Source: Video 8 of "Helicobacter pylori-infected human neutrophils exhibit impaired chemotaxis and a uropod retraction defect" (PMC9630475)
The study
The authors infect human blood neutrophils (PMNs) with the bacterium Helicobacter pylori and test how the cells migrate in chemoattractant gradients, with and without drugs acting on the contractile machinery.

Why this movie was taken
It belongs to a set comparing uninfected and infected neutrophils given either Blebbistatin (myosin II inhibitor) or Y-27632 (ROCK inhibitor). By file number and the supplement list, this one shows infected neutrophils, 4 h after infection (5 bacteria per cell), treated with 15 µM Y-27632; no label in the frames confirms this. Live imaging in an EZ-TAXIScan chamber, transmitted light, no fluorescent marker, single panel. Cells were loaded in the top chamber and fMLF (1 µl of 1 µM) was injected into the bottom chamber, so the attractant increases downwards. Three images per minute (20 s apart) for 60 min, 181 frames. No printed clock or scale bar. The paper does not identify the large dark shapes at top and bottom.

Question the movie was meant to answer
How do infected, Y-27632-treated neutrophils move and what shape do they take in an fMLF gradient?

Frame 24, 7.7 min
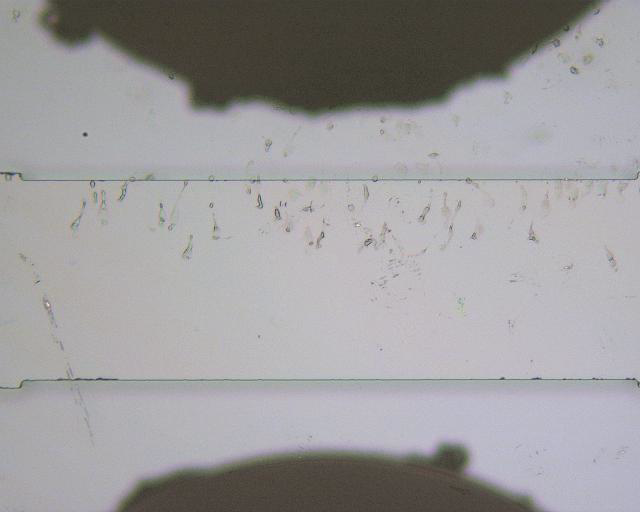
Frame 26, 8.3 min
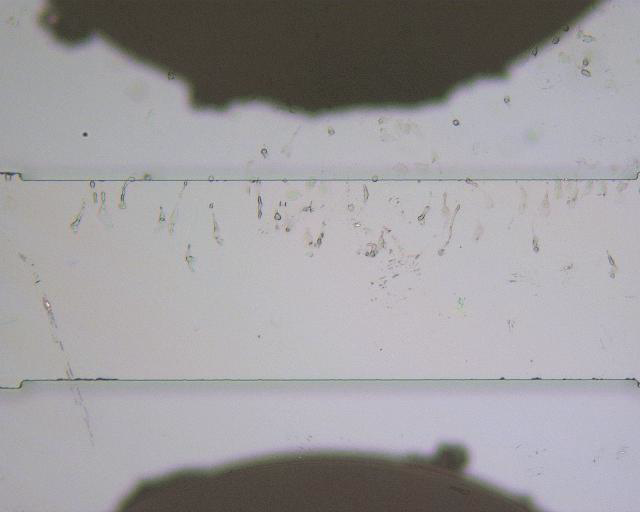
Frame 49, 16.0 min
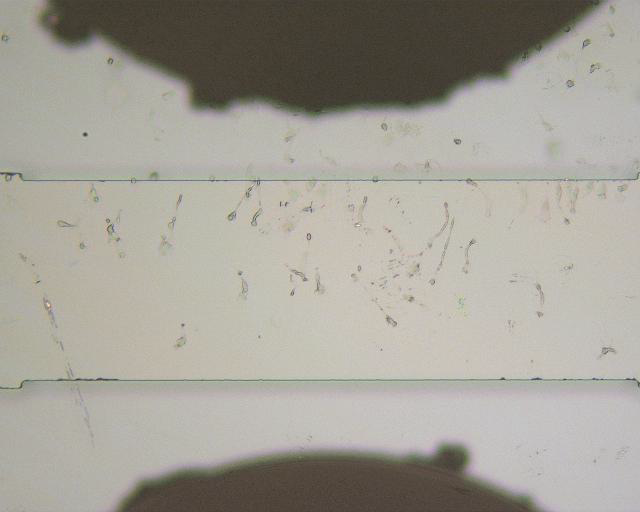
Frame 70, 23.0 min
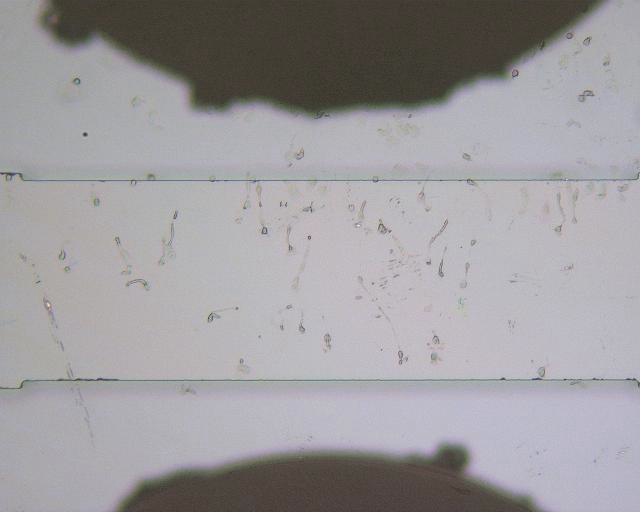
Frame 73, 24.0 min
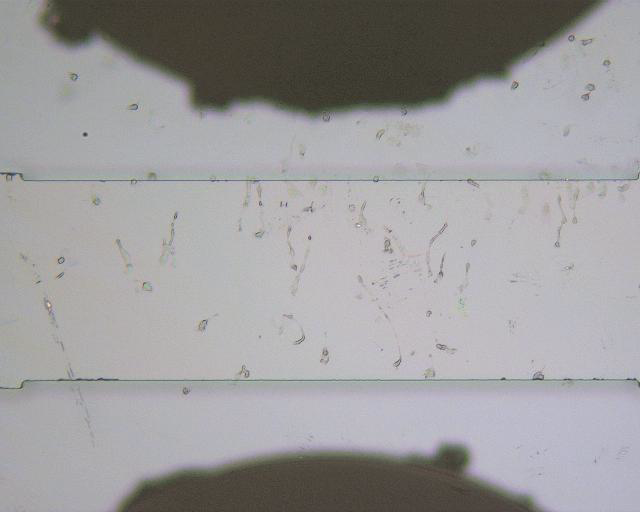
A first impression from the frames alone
A front seems to pinch off and both pieces stay active. Seen: a round front is joined to a stretched body by a thinning neck. A gap is visible at about 15.0-15.7 min, then the small round body creeps on by about an eighth of the terrace while the remainder draws in its rear and makes a new front toward fMLF. Known: anucleate leukocyte fragments can keep motile behaviour. Inference: if the rear cannot release, protrusion may tear a neutrophil in two and create a cytoplast spontaneously, with the mother cell repolarising. If common, this would change cell counts and migration statistics and would be an unusual result of combined infection and ROCK inhibition.

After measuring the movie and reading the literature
Stretched neutrophils lose a small front piece
In one drug-treated, infected neutrophil that could not pull in its tail, the front pinched off as a small body that kept wandering for about 40 minutes while the rest of the cell pulled in its tail and made a new front; five other clear pinch-offs were found in three drug-treated movies, but only some of those pieces travelled.

What cannot be shown comes first. There is no nuclear or membrane dye, so the small piece may hold a nuclear lobe, and a thread below resolution may persist. The untreated, uninfected control was not opened, and no rate per cell was obtained.

A neutrophil normally pushes out its front and pulls in its tail. Here the tail fails to let go and cells stretch. The first reader saw one long cell's front pinch off and both parts stay active. For this one cell the pixels support that.

The small round end belongs to the long cell from at least frame 38. The neck thins over frames 43-46. The claimed break at 15.0-15.7 min is too early: the strand looks absent at 46-47, returns at 48-49, then fades. In frames 55-60 the 17-19 pixel gap matches background. The body was followed to frame 165, forty minutes, moving far beyond the jitter of fixed specks. It first moved down, then wandered and once reversed, so it is motile but not steadily chemotactic. By eye, the mother drew in its tail and spread a new front; the automatic measure of this failed.

Six pinch-offs were judged clear: three in this movie, two in infected blebbistatin-treated cells (V6), one in uninfected Y-27632-treated cells (V7). Four of the six pieces travelled. The other two, including the only one from uninfected cells, barely moved. V11 and V12 have plausible cases. In infected cells without drug (V2) the only two candidates were knobs following intact cells.

So infection is not needed for a piece to pinch off, though that rests on one event, and an extra effect of infection is not excluded: small-body counts are higher in infected cells at matched drug and time (13 vs 6, 23 vs 17). Weak contractility as the cause is inferred from one movie per condition.

The source paper describes elongation, dumbbells and failed uropod retraction, with nuclear lobes at either or both ends of Y-27632 cells. The text, figures and supplement legends examined do not report a cell dividing.

The kind of event is known. Dendritic cells lacking Lfc, or given nocodazole with or without Y-27632, rupture into motile pieces in mazes and gels; needle-cut neutrophils yield a migrating nucleate half and a blebbing anucleate one. What I did not find in print is neutrophils tearing in an open gradient under ROCK or myosin inhibition without a microtubule drug. A nuclear plus membrane dye and a blinded count per condition would settle it.

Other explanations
1. A tether below resolution still joins the pieces (about 15-20%). For: the strand seemed absent at f46-47 and returned at f48; f62 has a faint residue; one V12 event keeps a thread. Against: no signal across 17-19 px in f55-60, and the pieces follow unrelated paths.
2. A separate small cell or debris overlapping the tip (about 5%). For: small bodies and debris exist on this terrace. Against: the tip is the cell's own front from f38, traced frame by frame, and no other body arrives.
3. The small piece carries a nuclear lobe (about 35-40%). For: lobes sit at either pole in fixed Y-27632 cells. Against: small and pale, which is weak evidence.
4. Drift, focus or codec artefact (under 3%). Compression blocks are visible, but fixed specks do not move and the ledge is stable.
5. Needs infection plus ROCK inhibition. A pinch-off occurs in uninfected+Y (V7, n=1), so not required for pinching off; a travelling piece was clear only in infected cells (4 of 4), so infection may still matter for that.

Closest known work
PMC7265309 (opened), nearest: dendritic cells lacking Lfc, or given nocodazole with or without Y-27632, fail to retract protrusions and rupture; Lfc-/- cells 'auto-fragment into migratory cytoplasts' in over 25%. Same: retraction failure in a migrating leukocyte, motile pieces. Differs: dendritic cells, competing protrusions in branched channels or gels, microtubule/Lfc perturbation; for Y-27632 alone the passage read mentions long undecided protrusions, not rupture. Left as new: neutrophils, open terrace, front torn from rear, ROCK or myosin drug without nocodazole.
PMC4552846 (opened): human neutrophils cut with a needle; nucleate half migrates, anucleate half blebs. Differs: surgical; here 4 of 6 small pieces travelled.
PMC3808352 (opened at keywords): filamin-A-null neutrophils elongate with unretracted tails; no fragmentation in the passages found.
PMC4848558 (abstract only): Rho-ROCK-myosin in primary monocytes.
PMC7842913 (abstract only): Bartonella BepC, failed rear retraction and host cell fragmentation.
Heat-made neutrophil cytokineplasts and DOCK8 cytothripsis are recalled from memory; checks did not retrieve the originals.

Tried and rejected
Automatic small-object count: over-counts dragged knobs, tethered fronts, edge cells and cells coming into focus; no rate is claimed, and only part of the V6, V11 and V12 lists was viewed. Automatic mother-rear readout: followed a neighbour, dropped. Gap time of 15.0-15.7 min: rejected as the final break. Steady chemotaxis of the fragment: rejected, it wanders after f79. 'All shed pieces are motile': rejected, 2 of 6 barely moved. Infection needed for pinching off: not supported, on one V7 event.

